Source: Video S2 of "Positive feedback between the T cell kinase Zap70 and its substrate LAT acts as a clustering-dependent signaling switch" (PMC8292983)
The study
The authors build light-controlled versions of Zap70 and LAT and express them in NIH 3T3 mouse fibroblasts, to ask how the way the two proteins are organised affects signalling.

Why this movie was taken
It is part of the basic test of the tools. The grey signal is TagRFP-SspB-Zap70, imaged by live confocal microscopy; LAT itself is not fluorescent. LAT is fused to iLID, which binds SspB in blue light, and to a FUS-Cry2 domain. In 'iLID-Drop' cells Cry2 is light-sensitive; in 'iLID-Only' cells a point mutation (D387A) makes it light-insensitive. There are two unlabelled panels; left is probably iLID-Only and right iLID-Drop. Images were taken every 5 s for 5 min; the printed clock runs from 0 to 300 s. The blue bar under the clock presumably marks blue light on. White scale bars are probably 20 µm (the value in the related figure). Brightness may be scaled differently before and after light.

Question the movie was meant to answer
How does the distribution of the Zap70 signal behave over time under blue light, and how do the two panels compare?

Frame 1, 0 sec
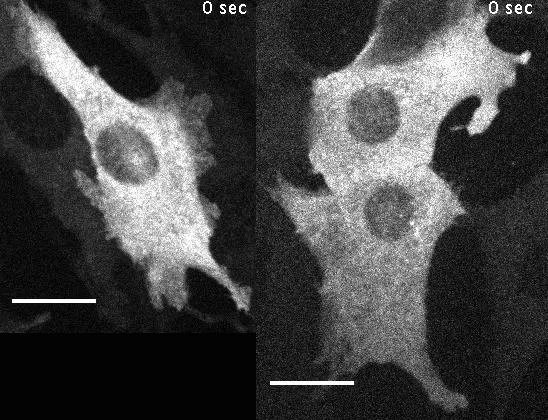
In T cells, Zap70 is recruited to triggered antigen receptors, where it becomes active and phosphorylates tyrosines on LAT. Phosphorylated LAT then binds adaptors and enzymes that can crosslink it into signalling condensates. Fibroblasts normally lack this receptor-Zap70-LAT module, so these 3T3 cells let the authors impose its organisation with light. Blue light should make iLID expose its SspB-binding site, so that Zap70 docks on LAT. In iLID-Drop cells it should also make Cry2 oligomerise and, helped by FUS's self-associating disordered region, gather LAT into droplets that bring Zap70 along. In iLID-Only cells the D387A mutation should leave binding without clustering. LAT is unlabelled, so its position can be inferred only from Zap70.

At 0 s there is no blue bar, and the cells appear to be in the dark state. Zap70 fills the cytoplasm of the main cells in both panels almost evenly, as expected of a soluble, unbound protein, and is lower but present in their nuclei. The thin, ruffled edges are dimmer, probably because they hold less cytoplasm in the optical section. A brighter patch within the left cell's nucleus and a few specks beside the lower right nucleus precede any marked illumination, so they are probably not light-induced droplets.

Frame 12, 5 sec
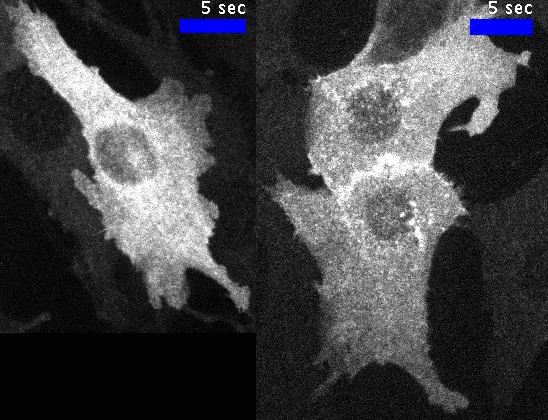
Within one 5 s interval of blue light, Zap70 begins leaving the soluble pool, consistent with the fast step: iLID recruits a soluble SspB partner to the membrane of other cells with a half-time near 5 s (PMC10393062). In the probable iLID-Drop cells, Zap70 concentrates along the contact between the two cells, in spots and an elongated streak beside the lower nucleus and in fine grains around the upper one, while the cytoplasm farther out dims. The spots and streak beside the lower nucleus grow out of the specks already present in the dark, so they may mark LAT-rich internal membranes, such as Golgi or endosomes, that now capture Zap70; in T cells most LAT is on such membranes (PMC7916135). Some Cry2 variants also cluster within seconds (PMC5482817), so timing alone cannot separate binding to LAT already in place from new droplets.

In the probable iLID-Only cell, Zap70 stays largely smooth, but the thin ruffles brighten relative to the cell body. That would fit capture by membrane-associated LAT, though rescaled brightness or ruffle movement could contribute. The nuclear patch persists and brightens no more than the nucleus around it, so it gives no sign of a light response of its own.

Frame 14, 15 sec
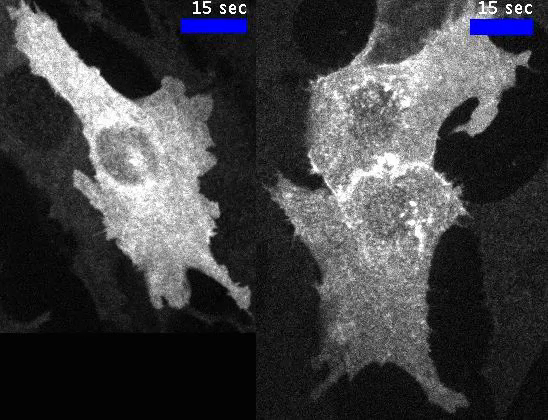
Zap70 keeps moving from the soluble pool onto membranes, as expected while iLID stays open and diffusing SspB-Zap70 finds free LAT. In the probable iLID-Drop cells, the junction sharpens into a nearly continuous bright line that extends along neighbouring free edges, so Zap70 is probably marking plasma membrane LAT. A small dark pocket opens within its thickest part, probably a fold or vesicle outlined by LAT-bearing membrane. The grains around and over the upper nucleus coarsen into distinct spots, while the spots and streak beside the lower nucleus hold their places. This suggests LAT-bearing internal membranes filling with Zap70, though early Cry2-FUS clustering may contribute. All the nuclei stand out less, and signal over them rises while the outlying cytoplasm falls. Zap70 is therefore probably binding LAT in the membranes just above and below each nucleus, rather than merely draining faster from the cytoplasm than from the nucleus.

In the probable iLID-Only cell, the thin ruffles gain on the cell body without forming spots, from about 0.4 of its brightness in the dark to about 0.6, supporting binding to LAT in the plasma membrane. The patch at its nucleus brightens roughly in step with the nucleus around it, so it may be a membrane fold, or Golgi lying over the nucleus.

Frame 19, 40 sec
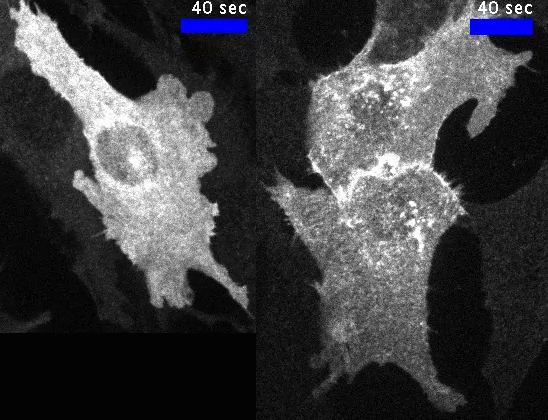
Zap70 is past its fastest relocation but is still being captured. In the probable iLID-Drop cells, the pattern set by 15 s mostly intensifies in place. The cell contact, already continuous, stands out more because the cytoplasm beside it keeps dimming, and grains over and around the upper nucleus resolve into compact, rounder spots. Finer grains also sharpen in the lower cell's cytoplasm just beyond its nucleus. Growth over tens of seconds fits Cry2-FUS gathering LAT together with its bound Zap70, probably on membranes where LAT already sits. Continued filling of endosomes or Golgi would look similar, and without a LAT signal the two cannot be separated. The lower nucleus is now hard to tell from its surroundings, as expected if soluble Zap70 falls while membrane-bound Zap70 above and below the nucleus rises.

The probable iLID-Only cell gains no comparable spots. Its Zap70 stays smooth while the ruffles round into lobes and climb to about 0.8 of the body's brightness, so binding is still under way rather than at a plateau. The contrast supports clustering needing active Cry2. Its nuclear patch simply persists.

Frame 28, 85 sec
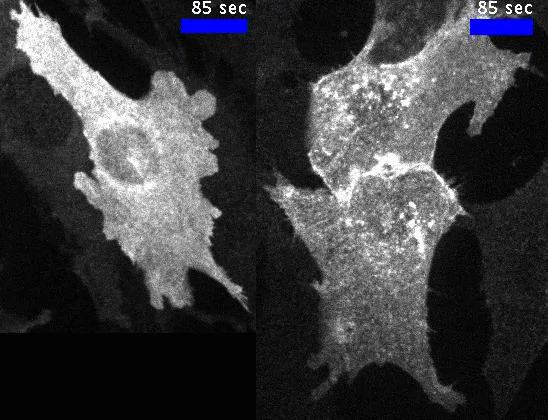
Zap70 assemblies in the probable iLID-Drop cells are now coarsening rather than forming everywhere anew. In the upper cell, grains around the nucleus become larger, better separated spots that spread further into the cytoplasm on the junction-free side, and a few small spots stand out in its arm. The lower cell's spots stay beside its nucleus, with the streak there now a continuous bar roughly 7 µm long if the scale bar is 20 µm, and with more spots just below the junction. This slow growth fits Cry2-FUS clusters recruiting more LAT-Zap70 or merging, although no clear fusion is visible and moving endosomes could contribute. The cell contact stays bright, but its thickest part is clipped at display white, so whether Zap70 is still accumulating there cannot be read.

The probable iLID-Only cell still forms no spots after more than a minute of light, strengthening the case that binding alone does not cluster Zap70. Its lobes reach about 0.9 of the body's brightness as the thick cytoplasm keeps dimming, so binding continues. The lobes also keep remodelling, probably ordinary ruffling. The patch at its nucleus narrows into a streak, which favours a membrane fold or nuclear groove over a fixed nuclear body.

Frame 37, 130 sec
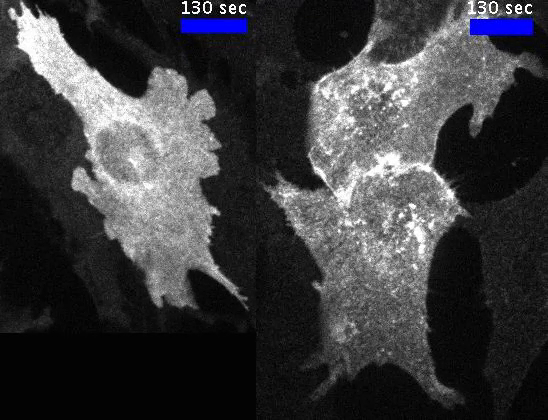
Zap70 in the probable iLID-Drop cells is now held in a slowly maturing pattern. Beside the lower nucleus the spots become slightly more numerous and crowd into short chains, with about a tenth more total spot area than at 85 s but little change in typical size. The bar near the cell's side thickens and a shallow notch forms toward its outer end, with separate spots just beyond it. LAT-Zap70 clusters could be growing on a shared membrane compartment, or small endosomes could be gathering near the nucleus; no clear fusion separates these. In the upper cell the spots shift and regroup with little net gain, although signal slowly gathers beside the nucleus on the side away from the arm. The junction stays bright, so Zap70 binding there seems sustained, probably because continued light keeps iLID open while individual SspB bonds turn over.

The probable iLID-Only cell still makes no comparable spots, although its lobes broaden and fan out, so active membrane remodelling alone does not produce them. Those lobes now match the cell body in brightness, as expected if smooth membrane binding has kept drawing Zap70 from the thicker cytoplasm. Its nuclear patch varies in shape without continuing to narrow, so my reading of a progressive change into a streak was too strong.

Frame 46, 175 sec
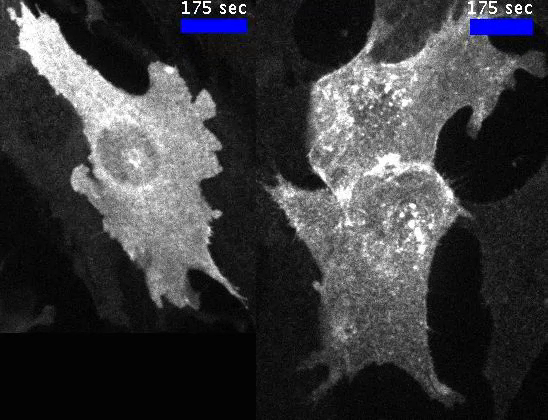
Zap70 in the probable iLID-Drop cells stays concentrated in its established assemblies, which now mainly rearrange. Beside the lower nucleus, the chains rearrange without a clear fall in spot number, so merging is not evident. The bar near that cell's side keeps its notch through about 175 s, as if two segments lie end to end on one structure. The upper cell keeps its spots around and over the nucleus, with the patch at the nucleus's side still filling in, and the junction stays bright. Total spot area is nearly flat, so most of the available Zap70 has probably settled into a balance of binding and release.

The probable iLID-Only cell gains a bright spot at the tip of its upper lobe, visible by 150 s and brightest at about 175 s. Because it is single and sits on a moving edge, it is more likely a ruffle folding back, stacking Zap70-bearing membrane, than a droplet. The neighbouring lobes narrow, consistent with partial retraction. Zap70 elsewhere stays smooth, and the nuclear patch becomes more compact, sometimes ring-like, which would suit a membrane infolding seen in cross-section.

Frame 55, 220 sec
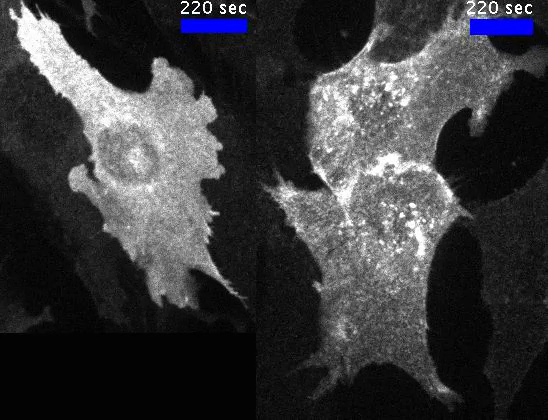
Zap70 assemblies in the probable iLID-Drop cells hold their overall pattern after more than three minutes of light, with local change mainly in the lower cell. There the spots become slightly fewer and larger, and more discrete ones now lie over and around the nucleus. The notch in the bar near that cell's side fills, leaving it continuous again by 220 s. This structure has been elongated since the first seconds of light and still is. A free liquid droplet of this size would be expected to round up, so the bar is more likely LAT-Zap70 held along a membrane compartment, a gel-like cluster, or unresolved neighbouring spots. Around and over the upper nucleus the spots shift without growing further. The junction remains bright, consistent with sustained Zap70 binding there.

In the probable iLID-Only cell, the spot at the upper lobe's tip fades between about 195 and 220 s as the lobe changes shape, supporting a transient ruffle fold over a droplet. Another brief bright point, at the tip of a fine process on the same flank, brightens at about 200 to 210 s and fades too. Zap70 otherwise stays smooth. The nuclear patch switches between ring-like and diffuse forms, so its compaction was not a lasting trend.

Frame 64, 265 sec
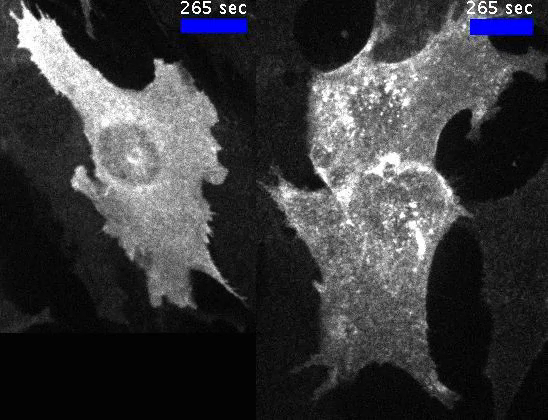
Zap70 remains in a near steady state in the probable iLID-Drop cells. Binding, clustering and release under continued light now alter local detail more than overall distribution. The junction stays bright, and the small dark pockets outlined by Zap70 in its thickest part, the first visible since about 15 s, persist and look clearer, so they are probably stable folds or vesicles of LAT-bearing membrane. The bar beside the lower nucleus has stayed elongated for over four minutes, which further disfavours a freely relaxing liquid droplet. Some rounder spots over that nucleus become less distinct by 265 s, so coarsening is not uniform; cluster movement or a focus shift could explain this.

The probable iLID-Only cell still forms no comparable spots. A dim margin that bulged from its upper lobe at about 215 to 230 s is now narrowing, consistent with a thin lamella that extended or lifted and is being withdrawn. The neighbouring lobes merge into a smoother edge, while one rounded lobe further along that flank swells. A fine Zap70 line persists at the base of the opposite protrusion, probably folded membrane. The nuclear patch keeps fluctuating in place.

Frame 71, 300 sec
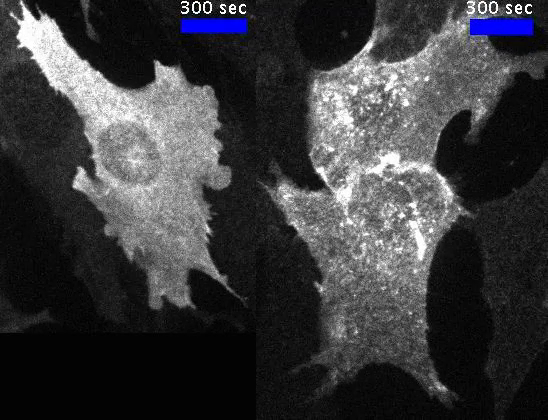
Zap70 ends five minutes of light in two different states. In the probable iLID-Drop cells, it remains concentrated at the junction and in spots around the upper nucleus, including a patch at the nucleus's side that has filled in gradually since about 85 s. Spots over the lower nucleus shift position but stay about as numerous as at 265 s, some of them lined up toward the bar. The bar has been elongated for nearly the whole illumination, and the nearest spot now adjoins its end without either rounding up. That persistence again favours LAT-Zap70 held on a membrane or in a gel-like cluster over a free liquid droplet.

The probable iLID-Only cell never forms comparable spots. The dim margin of its upper lobe is gone by about 280 s, leaving a concave edge, so it was withdrawn rather than refilled, while the next lobe pushes out. The rounded lobe further along the flank keeps swelling, to roughly 6 µm across if the scale bar is 20 µm. The nuclear patch weakens, within its usual fluctuation.

The contrast supports active Cry2 adding clustering to Zap70-LAT binding, but few cells are shown. With light on throughout, neither reversibility nor downstream signalling is tested here.

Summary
In T cells, Zap70 phosphorylates LAT, which then nucleates signalling condensates. Here blue light controls how the two proteins are organised in fibroblasts: iLID docks SspB-Zap70 on LAT, and light-sensitive Cry2 with FUS should cluster the complex. At 0 s, Zap70 is mostly diffuse in the cytoplasm and lower in nuclei, with a few perinuclear specks in one probable iLID-Drop cell.

In the probable iLID-Drop cells, Zap70 marks the cell contact and internal spots by 5 s, more strongly by 15 s, as the outlying cytoplasm dims. The fast step is probably docking on LAT already at membranes. Most of the spot signal is present by 40 s. Upper-cell spots enlarge until about 85 s and lower-cell spots increase until about 130 s, as expected if Cry2-FUS gathers LAT. After that they mostly rearrange, so binding and release are probably near balance.

In the probable iLID-Only cell, Zap70 stays smooth. Its thin ruffles rise from about 0.4 of the body's brightness in the dark to 0.6 at 15 s and match it by 130 s, so smooth binding continues for about two minutes while the edges remodel.

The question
Under blue light, Zap70 shifts from a mostly diffuse pool to persistent junctional and punctate assemblies in the probable iLID-Drop cells. In the probable iLID-Only cell it is probably redistributed to membrane without comparable spots. Compare 0 with 15 s for the fast change, 15 with 85 s for spot growth, and 300 s for persistence.

The movie answers this clearly for the cells shown, but only partly as a test of mechanism. Panel identity is inferred, LAT is unseen, few cells are shown, and brightness scaling may differ after light. In companion movies, probable iLID-Only cells also light up their contacts and a smooth perinuclear patch, so those features need only binding; the distinct spots are the better sign of clustering. Early spots could still be LAT-bearing membranes filling with Zap70, so not every spot is necessarily a droplet.

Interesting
1. The probable iLID-Drop cells concentrate Zap70 at their shared contact by 5 to 15 s. LAT may be enriched there, or two apposed or folded membranes may simply hold more of it; Cry2 clustering is probably not required, since probable iLID-Only cells in companion movies do the same. I am confident of the accumulation, unsure of the cause. Tagged LAT and a membrane dye, compared as ratios at contacts and free edges, would test this.

2. Perinuclear specks present before light seem to seed later spots, and a nearby bar, roughly 7 µm long, is elongated from the first seconds of light to the end. This suggests assembly on Golgi or endosomes, where T cells also keep much of their LAT (PMC7916135), or a gel-like state; moderate confidence. Organelle markers, FRAP and light withdrawal could separate these.

3. The probable iLID-Only cell's lamella looks broader by 15 s, but its outer edge has hardly moved, so Zap70 capture is mainly making existing thin membrane visible. Later its lobes do change shape, and one rounded lobe swells until 300 s. Whether light or Zap70 signalling promotes this protrusion is unknown; low confidence. A separate membrane marker, kinase-dead Zap70 and cells lacking the tools would test this.

